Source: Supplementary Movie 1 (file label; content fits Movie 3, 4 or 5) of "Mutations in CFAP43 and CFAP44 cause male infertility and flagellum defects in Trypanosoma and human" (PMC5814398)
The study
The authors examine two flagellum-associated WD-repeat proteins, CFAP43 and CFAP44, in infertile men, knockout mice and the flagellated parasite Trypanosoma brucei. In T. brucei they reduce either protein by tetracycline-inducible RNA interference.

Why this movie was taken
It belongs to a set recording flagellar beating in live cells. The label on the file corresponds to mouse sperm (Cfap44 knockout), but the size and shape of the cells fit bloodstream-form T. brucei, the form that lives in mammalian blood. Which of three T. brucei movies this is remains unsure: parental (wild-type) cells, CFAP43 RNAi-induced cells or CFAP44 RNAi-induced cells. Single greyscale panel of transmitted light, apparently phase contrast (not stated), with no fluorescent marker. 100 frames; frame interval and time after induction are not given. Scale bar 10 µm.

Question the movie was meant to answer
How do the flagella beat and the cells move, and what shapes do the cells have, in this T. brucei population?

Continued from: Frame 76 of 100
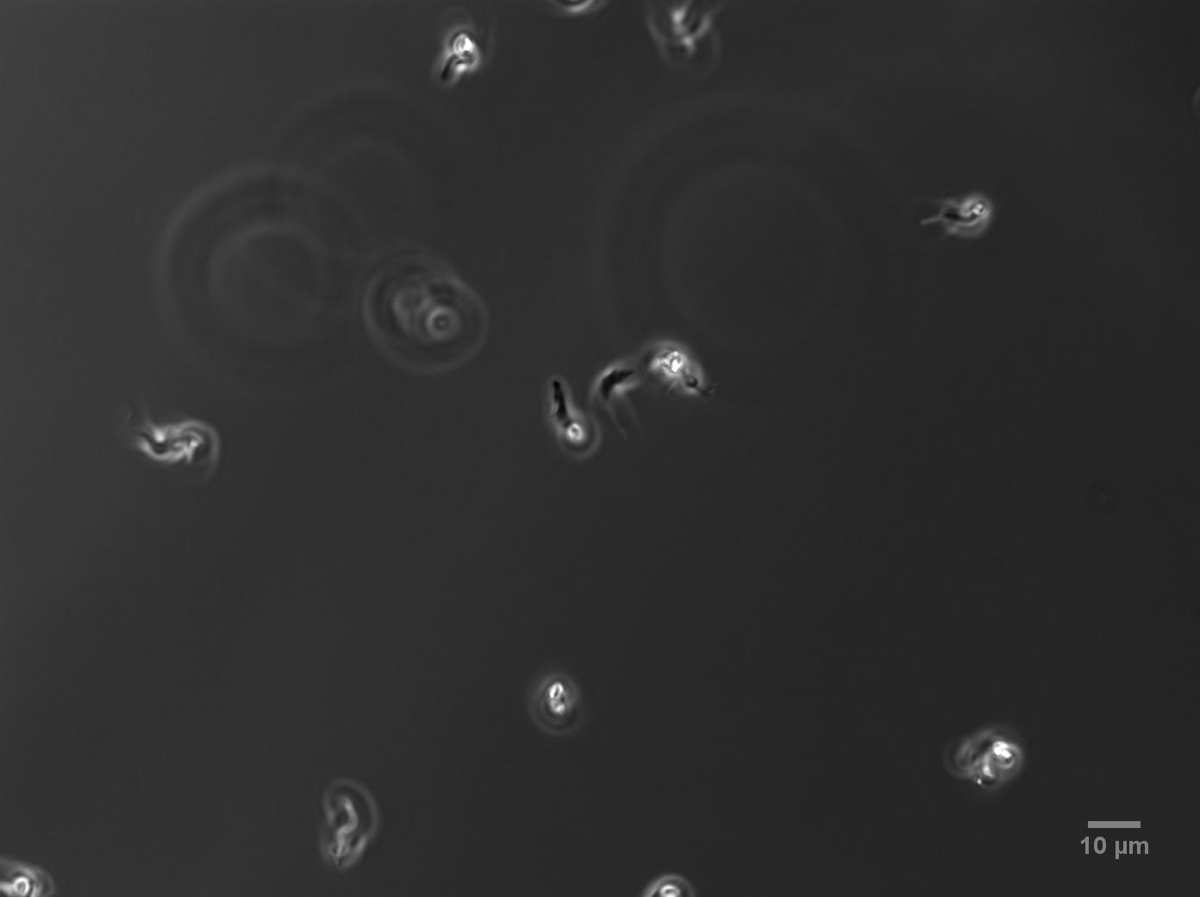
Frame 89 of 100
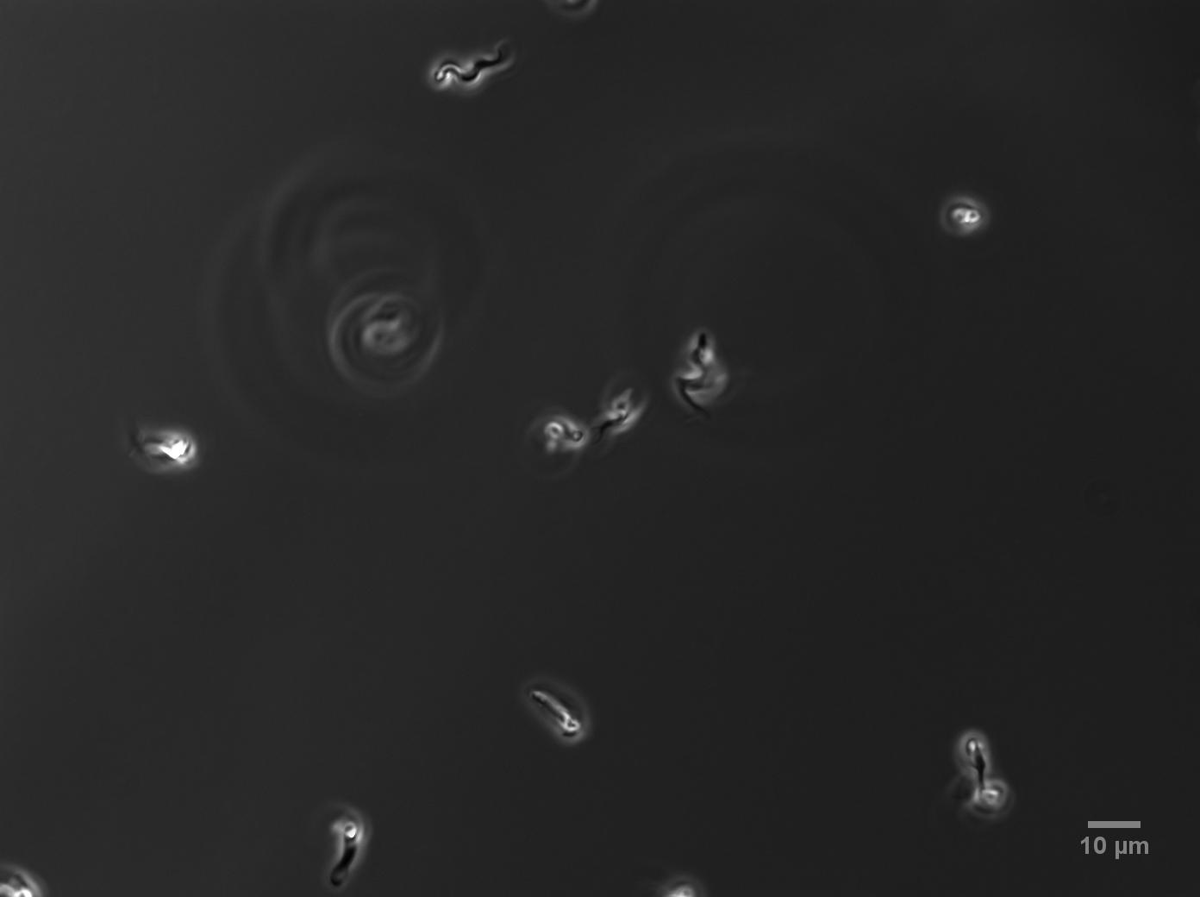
The short, curved cell and the compact mass part: the mass shifts about 5 µm sideways, across the drift shared by its neighbours, while the short cell moves a similar distance partly along that drift. A gap of roughly 6 µm opens, so the mass's own flagella probably did much of the pulling. The short cell now reaches repeatedly toward its other neighbour with a thin end, probably its flagellar tip. Without it, the mass still splays several mobile arms, so two adhering cells or a multiflagellate cell remain possible.

The swimmer from the former upper-right pair leaves past the top edge, while its ex-partner rolls in place. The out-of-focus upper-left cell travels about 9 µm, and a more defocused neighbour appears to move the opposite way, favouring swimming over shared flow.

The top-edge cell ends with several alternating bends along its body, as a wave train on one axoneme would produce, though its direction is unresolved. The formerly S-shaped cell opens into a rod, confirming its compact form was orientation. The lower-right pair unfolds with a thin filament at one outer end, bunches, then ends with one slender body tapering onto a near end-on partner. Two bodies joined by their inner ends again fit late division, without excluding adhesion.

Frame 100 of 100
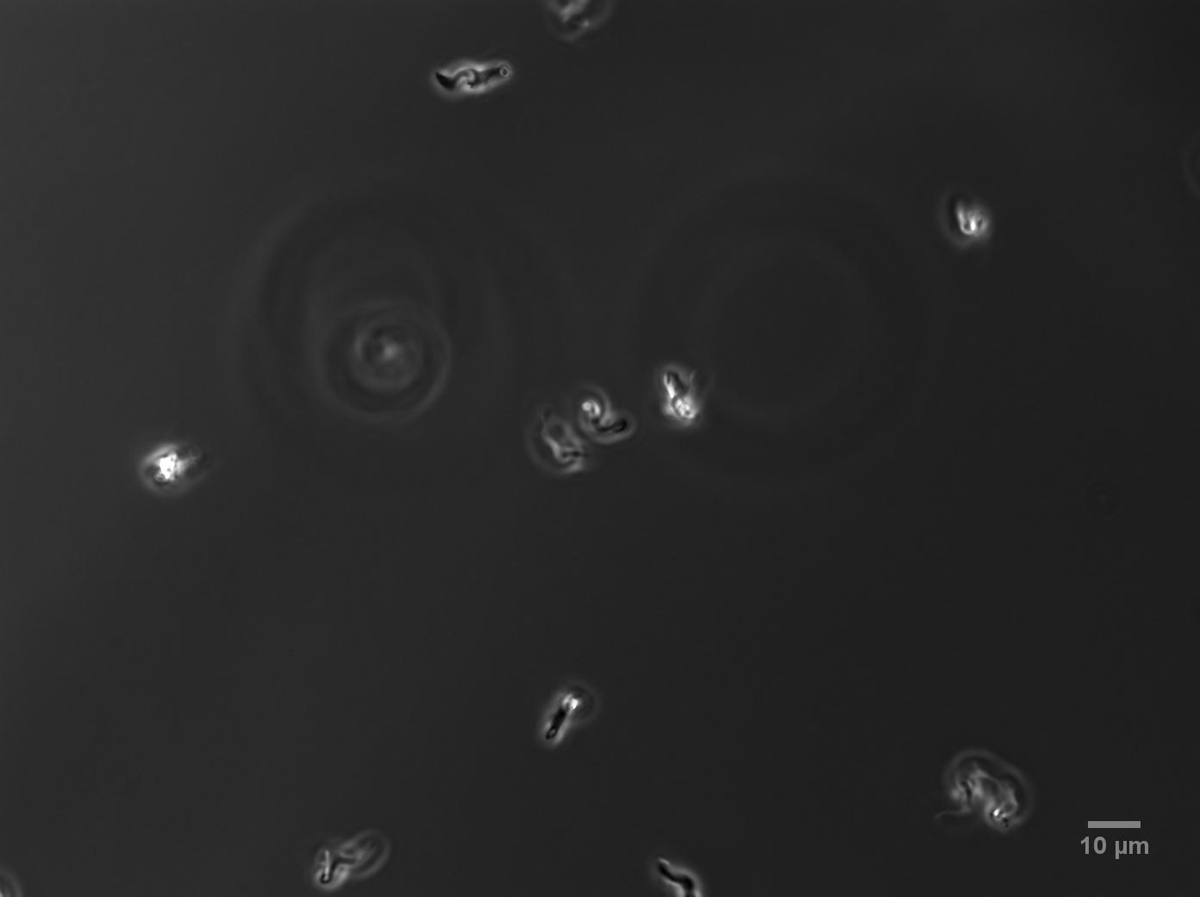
The flagella keep beating to the end of the movie, mostly turning that work into bending and rolling. The formerly S-shaped cell passes from rod to wave, C and chevron, then back to a rod, shifting only about 2 µm. The top-edge cell repeatedly re-extends its thin end, probably the anterior flagellar tip, from the same side, so its beat renews without turning it around or moving it along.

Several cells share a drift of about 3 µm. The compact mass moves further, about 6 µm, yet stays separate from the short, curved cell, and its arms still fold and splay.

The lower-right pair unfolds into one wavy outline with a thin filament at a free outer end, then bunches, never parting. Daughters of bloodstream-form cells can stay joined near their posterior ends for many minutes while twisting against each other (PMC4159584), so a pair that holds to the end need not have failed to divide.

Overall, beating is active and a few cells swim, but most travel poorly here. That is not abnormal in itself: few cultured wild-type cells swim persistently, and without obstacles beat reversals make them tumble (PMC3499580). The mostly slender, single cells contrast with the large multiflagellate masses of the two companion trypanosome movies, so this is probably the parental strain. Wave direction and the cause of the joins remain unresolved.

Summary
These cells are probably bloodstream-form *Trypanosoma brucei*, in which one flagellum attached along the body drives movement. Dyneins slide the axonemal doublets, and the resulting bends deform the elastic, microtubule-lined body. Nearly every cell kept changing shape from frame 1 to frame 100, so this machinery stayed active, but most of its work went into bending, rolling and tipping. Over the whole movie, the cells that could be followed shifted roughly 15–40 µm in broadly the same direction, so much of that movement was probably shared flow.

One cell swam clearly. An incoming cell met a neighbour around frames 21–22; the pair separated by frames 49–52, and one partner, which of the two cannot be told, travelled over 30 µm by frame 64, against the drift. It turned around frames 66–69 while slowing only partly, and left past the top edge before frame 89. An out-of-focus upper-left cell moved about 50 µm between frames 24 and 76, roughly three times its in-focus neighbours, so it probably swam too, though flow may vary with depth. The short, curved cell repeatedly touched or overlapped a compact mass, then parted clearly by frame 89. The lower-right pair never came apart. Frame interval is unknown, so beat frequency and speed cannot be given.

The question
The movie answers partly. Flagella beat vigorously, with strong curvature and three-dimensional rolling (frames 31–35, 49–54), yet most cells swim poorly; one sustained swimmer stands out (frames 49–76). Most bodies are elongated, and many round profiles are end-on or folded views: the upper-right cell unfolds after frame 1, and the formerly S-shaped cell reopens by frame 89. The lower-right pair and compact mass are the exceptions. Wave direction is unresolved. The strain is probably parental: the two companion trypanosome movies show almost only large multiflagellate masses that stay in place, as expected when flagellar defects block division (PMC1579245), and three populations were filmed. Poor travel does not argue against this, since few cultured wild-type cells swim persistently and most tumble without obstacles (PMC3499580).

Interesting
First, the swimmer moved thin end first (frames 58–61, 69–70) and curved onto a new course without a stop. Flagellum-first travel fits tip-to-base waves; the course change is fairly certain, its mechanism a guess. A few reversed beats are known to redirect trypanosomes (PMC3499580); high-speed imaging with a labelled flagellum would show whether that happened.

Second, two kinds of association coexist. One pair met and parted (frames 21–52), so contact can be temporary. The lower-right pair stayed joined at a narrow waist, with thin ends at both outer ends (frame 55). That matches daughters held near their posterior ends before abscission, which twist and can stay linked for over 20 minutes (PMC4159584). Normal late division is therefore likely, but adhesion is not excluded; staining DNA, flagella and membranes would decide.

Third, neighbours with active beats differed greatly in travel. Wild-type trypanosomes switch between swimming and tumbling (PMC3358310), and cells finishing division tumble (PMC3499580), so behavioural state and cell-cycle stage may explain this. The difference is clear but rests on few swimmers. Drift-corrected three-dimensional tracking, with cell-cycle stage scored per cell, would test it.

